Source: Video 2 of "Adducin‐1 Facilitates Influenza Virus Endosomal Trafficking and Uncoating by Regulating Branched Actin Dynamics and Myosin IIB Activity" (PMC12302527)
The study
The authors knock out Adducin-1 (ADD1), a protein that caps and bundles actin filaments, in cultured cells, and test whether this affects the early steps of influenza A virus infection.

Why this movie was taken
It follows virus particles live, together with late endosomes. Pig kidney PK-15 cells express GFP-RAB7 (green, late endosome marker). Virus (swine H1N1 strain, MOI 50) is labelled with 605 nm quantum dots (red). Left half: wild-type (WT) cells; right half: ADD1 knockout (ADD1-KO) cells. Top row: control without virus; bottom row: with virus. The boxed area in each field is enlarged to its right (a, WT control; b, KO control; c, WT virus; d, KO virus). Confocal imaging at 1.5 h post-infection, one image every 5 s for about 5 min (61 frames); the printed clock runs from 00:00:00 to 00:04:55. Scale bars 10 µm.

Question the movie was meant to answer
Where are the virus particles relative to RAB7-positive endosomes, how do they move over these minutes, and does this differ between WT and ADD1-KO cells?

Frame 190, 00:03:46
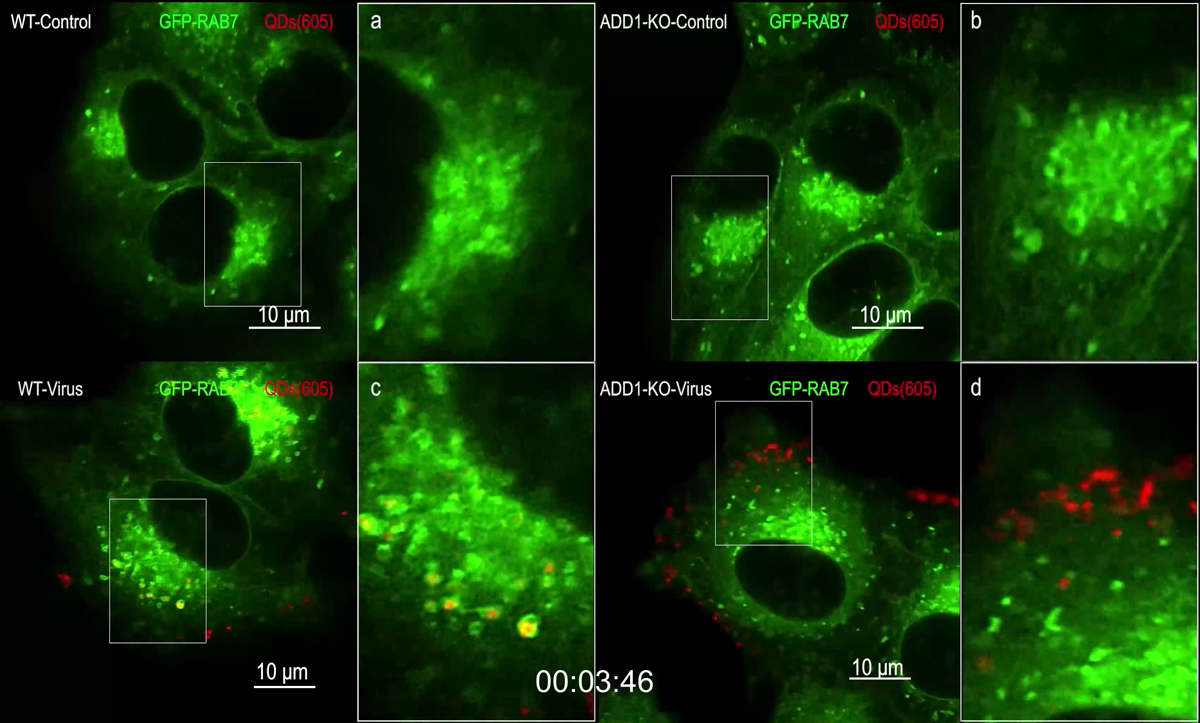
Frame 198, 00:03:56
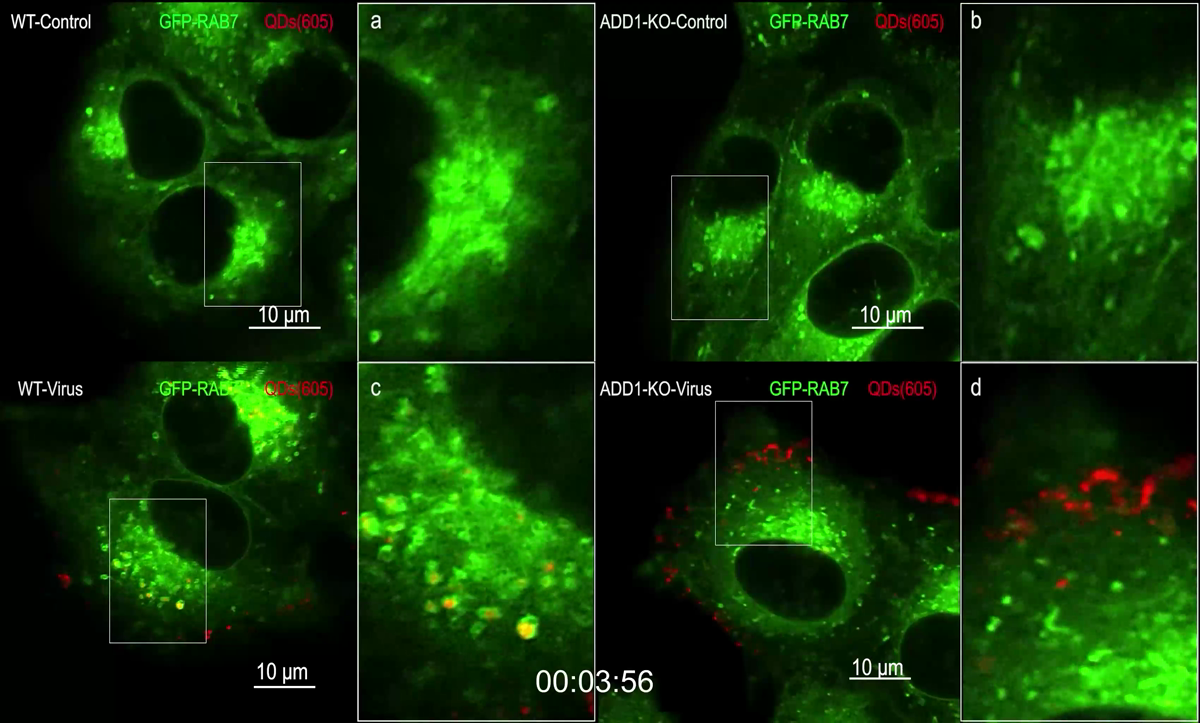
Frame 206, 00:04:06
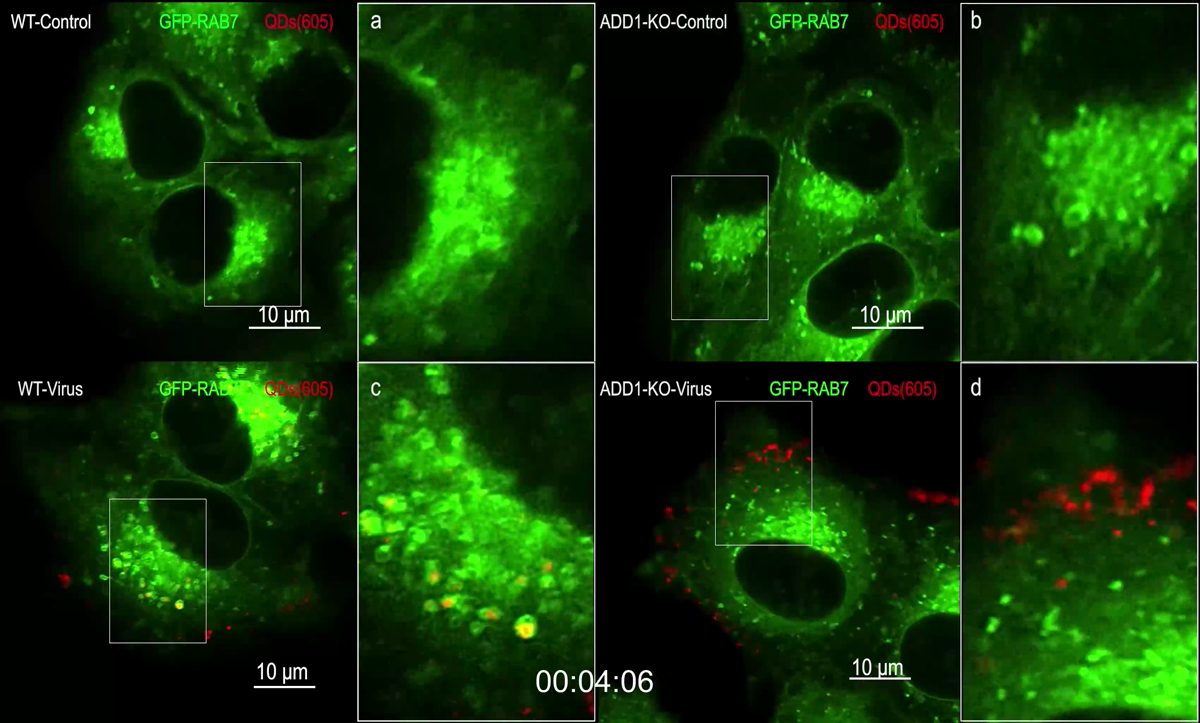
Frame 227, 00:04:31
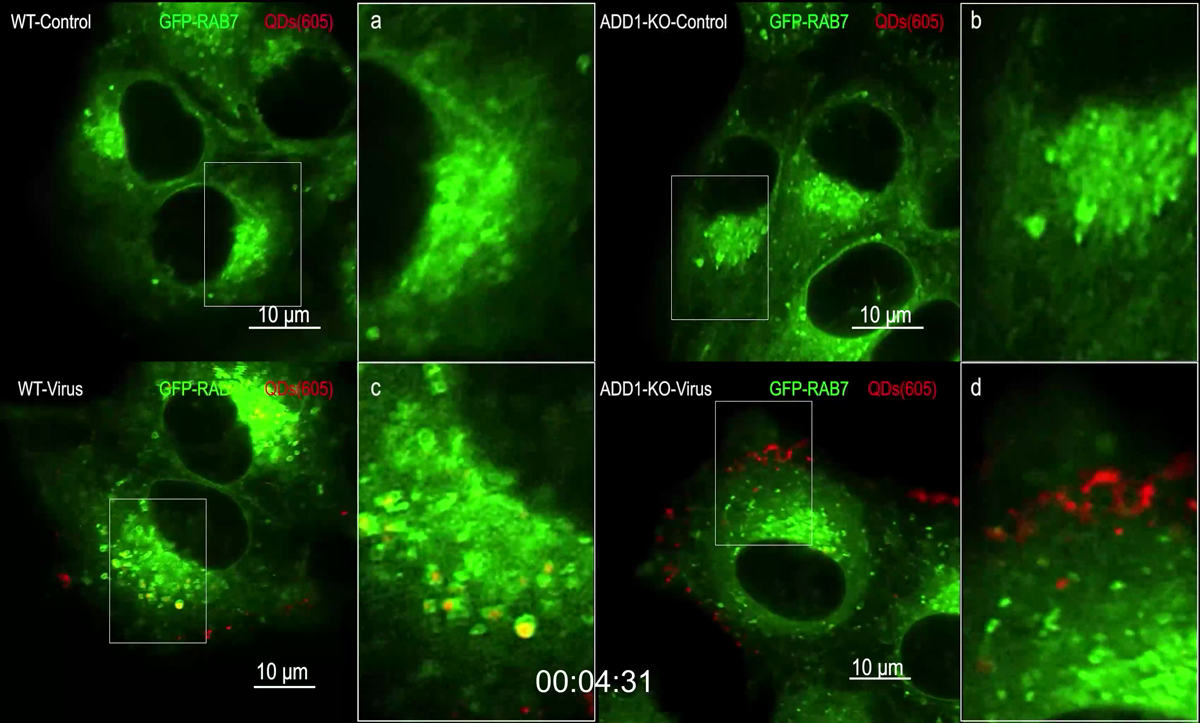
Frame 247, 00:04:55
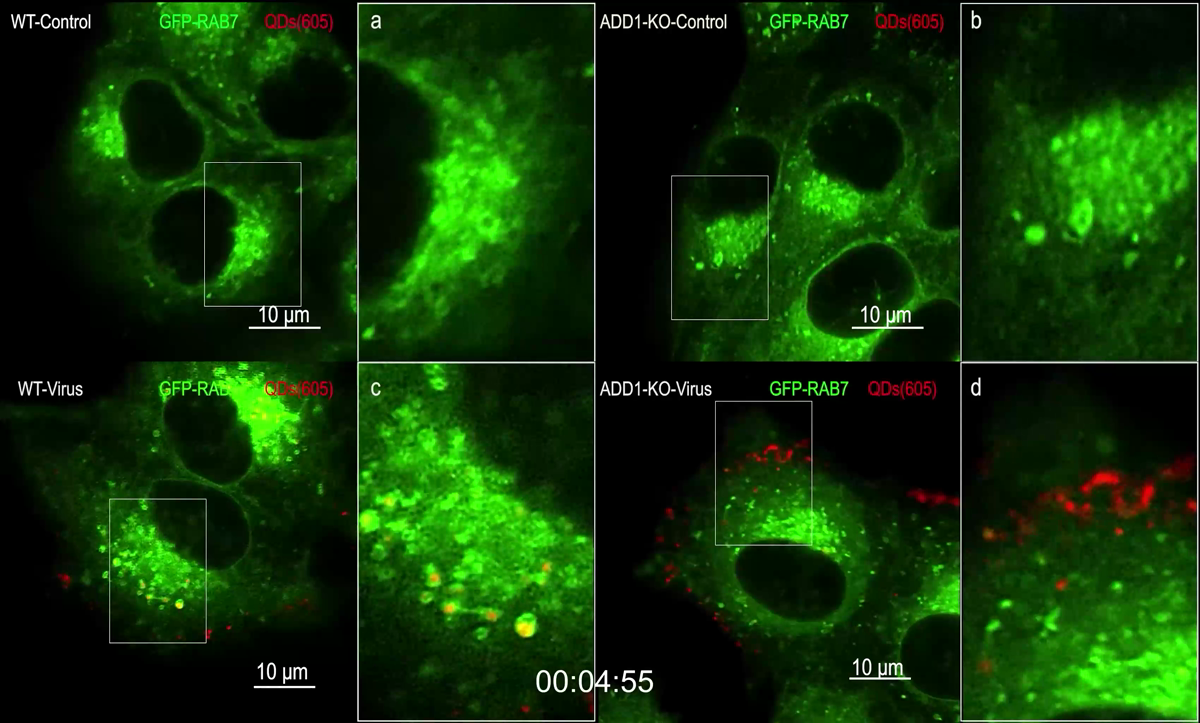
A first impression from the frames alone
Virus and RAB7 travel together along the knockout edge without turning inward. Seen: from about 04:12 a quantum-dot patch and a RAB7 spot leave the rest of a clump and move about 1 µm along the margin, staying overlapped to the end. Inference: co-movement is stronger evidence for a shared compartment than static overlap, so some knockout virus may acquire RAB7 at the periphery. If so, the defect is not only before RAB7 but also in leaving the cortex, for example tangential movement in abnormal cortical actin or missing dynein engagement.

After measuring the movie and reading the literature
One virus patch moves with a late endosome
In a single event, in one cell lacking the actin-binding protein ADD1, a patch of influenza virus signal and a late-endosome spot moved together for about 1 µm near the cell border without heading inward; why it did so is untested.

The co-movement is real, but it is one event in one knockout cell. The tests that would show a shared compartment or its cause (depth, RAB5, pH, actin, dynein) cannot be run on this movie.

From frame 215 to 247, about 38 seconds, a virus patch and a RAB7 spot shift together towards the left border: RAB7 1.1 µm, virus 0.89 µm, within 0.4 µm in 9 of 9 samples. Including the first step gives about 1.5-1.7 µm, but that step depends on whether the bright red at the clump or a faint patch already on the path is taken as the start. 'Leaves the clump' is therefore probable, not shown. The border stays still and neighbours hardly move. Red/green of 1.3-1.9 is far above the 0.74 at the 95th percentile of other RAB7 puncta. The path ends 0.4 µm farther from the nucleus, so it does not turn inward.

Results against a stronger reading: virus travel in the clean window is under the 1 µm required by a published co-trafficking rule. At the strict 1 µm threshold there are 0 knockout and 3 wild-type pairs. Over the whole knockout field, 1 of 191 tracks qualifies at 0.8 µm and none at 1 µm once bleed-through is excluded. Chance placement, with 58 tracks to choose from, predicts about 0.15 such events, though time shifts give none. The RAB5 movie shows no mobile knockout track among 33.

The first reader missed the prelude. A RAB7 spot circled these patches from the start, overlapped one for about a minute, then left or defocused with control-like red. A spot, perhaps the same, came back before the final run. Overlap alone did not mean carriage.

The best account is temporary coupling of one virus patch to a late endosome on an ordinary peripheral excursion. Contact without enclosure remains possible. A defect in leaving the cortex after RAB7 is an inference: nothing labels its supposed causes, the window is short, and the paper reports normal RAB7-endosome motility in knockout cells.

The source already plots knockout virus in RAB7 compartments, about 250 s as in wild type (Fig. 3k), and virus held on actin (Fig. 5). Virus moving with Rab7 endosomes is established for dengue. What remains is one undescribed exception to the statement that knockout virus vibrates in place.

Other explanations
1. Separate structures in contact: virus at the membrane or in an early compartment, pushed by or docked to a RAB7 organelle (18%). For: constant 0.1-0.3 µm offset; earlier overlap ended without visible red leaving. Against: overlap throughout nine moving samples. Not separable without z or RAB5.
2. Chance: RAB7 spot passing over different virus depths while the red centroid shifts within a pre-existing faint patch (8%). For: red already lay in frames 198-211 at 0.6-0.7 µm; random placement plus 58 tracks gives about 0.15 expected. Against: red brightness and position follow green for nine samples; time-shift null 0.
3. Edge or field movement (<2%): edge stable within 1 px.
4. Bleed-through (<2%) here: R/G 1.3-1.9. It does create false pairs elsewhere: 4 in the no-virus KO panel at weak correction, 0 at strong.
5. Compression (about 2%) for the motion; probable contributor to the red jump at frame 211.
A KO-specific exit defect after RAB7 is an added claim on top of the best reading, untested; I give it under 10%.

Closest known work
Nearest: PMC12302527 (source, opened). Same: KO virus occupying RAB7 compartments is plotted, peripheral retention reported. Left as new: only this one tangential co-movement.
PMC2592694 (opened, passages): dengue carried in Rab5/Rab7 endosomes; 45% of virus-carrying Rab5 endosomes merged with existing Rab7 endosomes. Differs: virus, cell, Rab5 co-imaged, no ADD1 loss.
PMC4065388 (opened, passages): retrovirus co-trafficking with Rab5/Rab7 under an explicit rule, and cites influenza co-trafficking with both. Differs: virus, no actin defect.
PMC4014599 (abstract only): polyomavirus kept peripheral by microtubule disruption, only a fraction in Rab7 endosomes.
PMC2533098 (abstract only): myosin-Vb tethers peripheral endosomes in actin-rich periphery; no virus.

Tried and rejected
Drift, edge motion and bleed-through as causes: rejected. Two earlier KO 'pairs' (1.48 and 1.33 µm at weak correction) vanish at strong correction. First overview count (14 of 264 at 1 µm) was contaminated by box lines and text; after masking 13 of 191 moved but none had R/G above 1.04, so bleed-through fits them. Measuring pick-up from the clump: clump falls and left region rises by about 7k units, but focus, codec refresh and the pre-existing patch prevent a conclusion. My static red-dot landmark jumped objects after frame 223 and was not used. My first draft described the automated result as '0.69 overlap, just misses'; a check shows this is 9 of 9 in the moving window after four pre-overlap samples, with travel of 0.89 µm as the true shortfall.

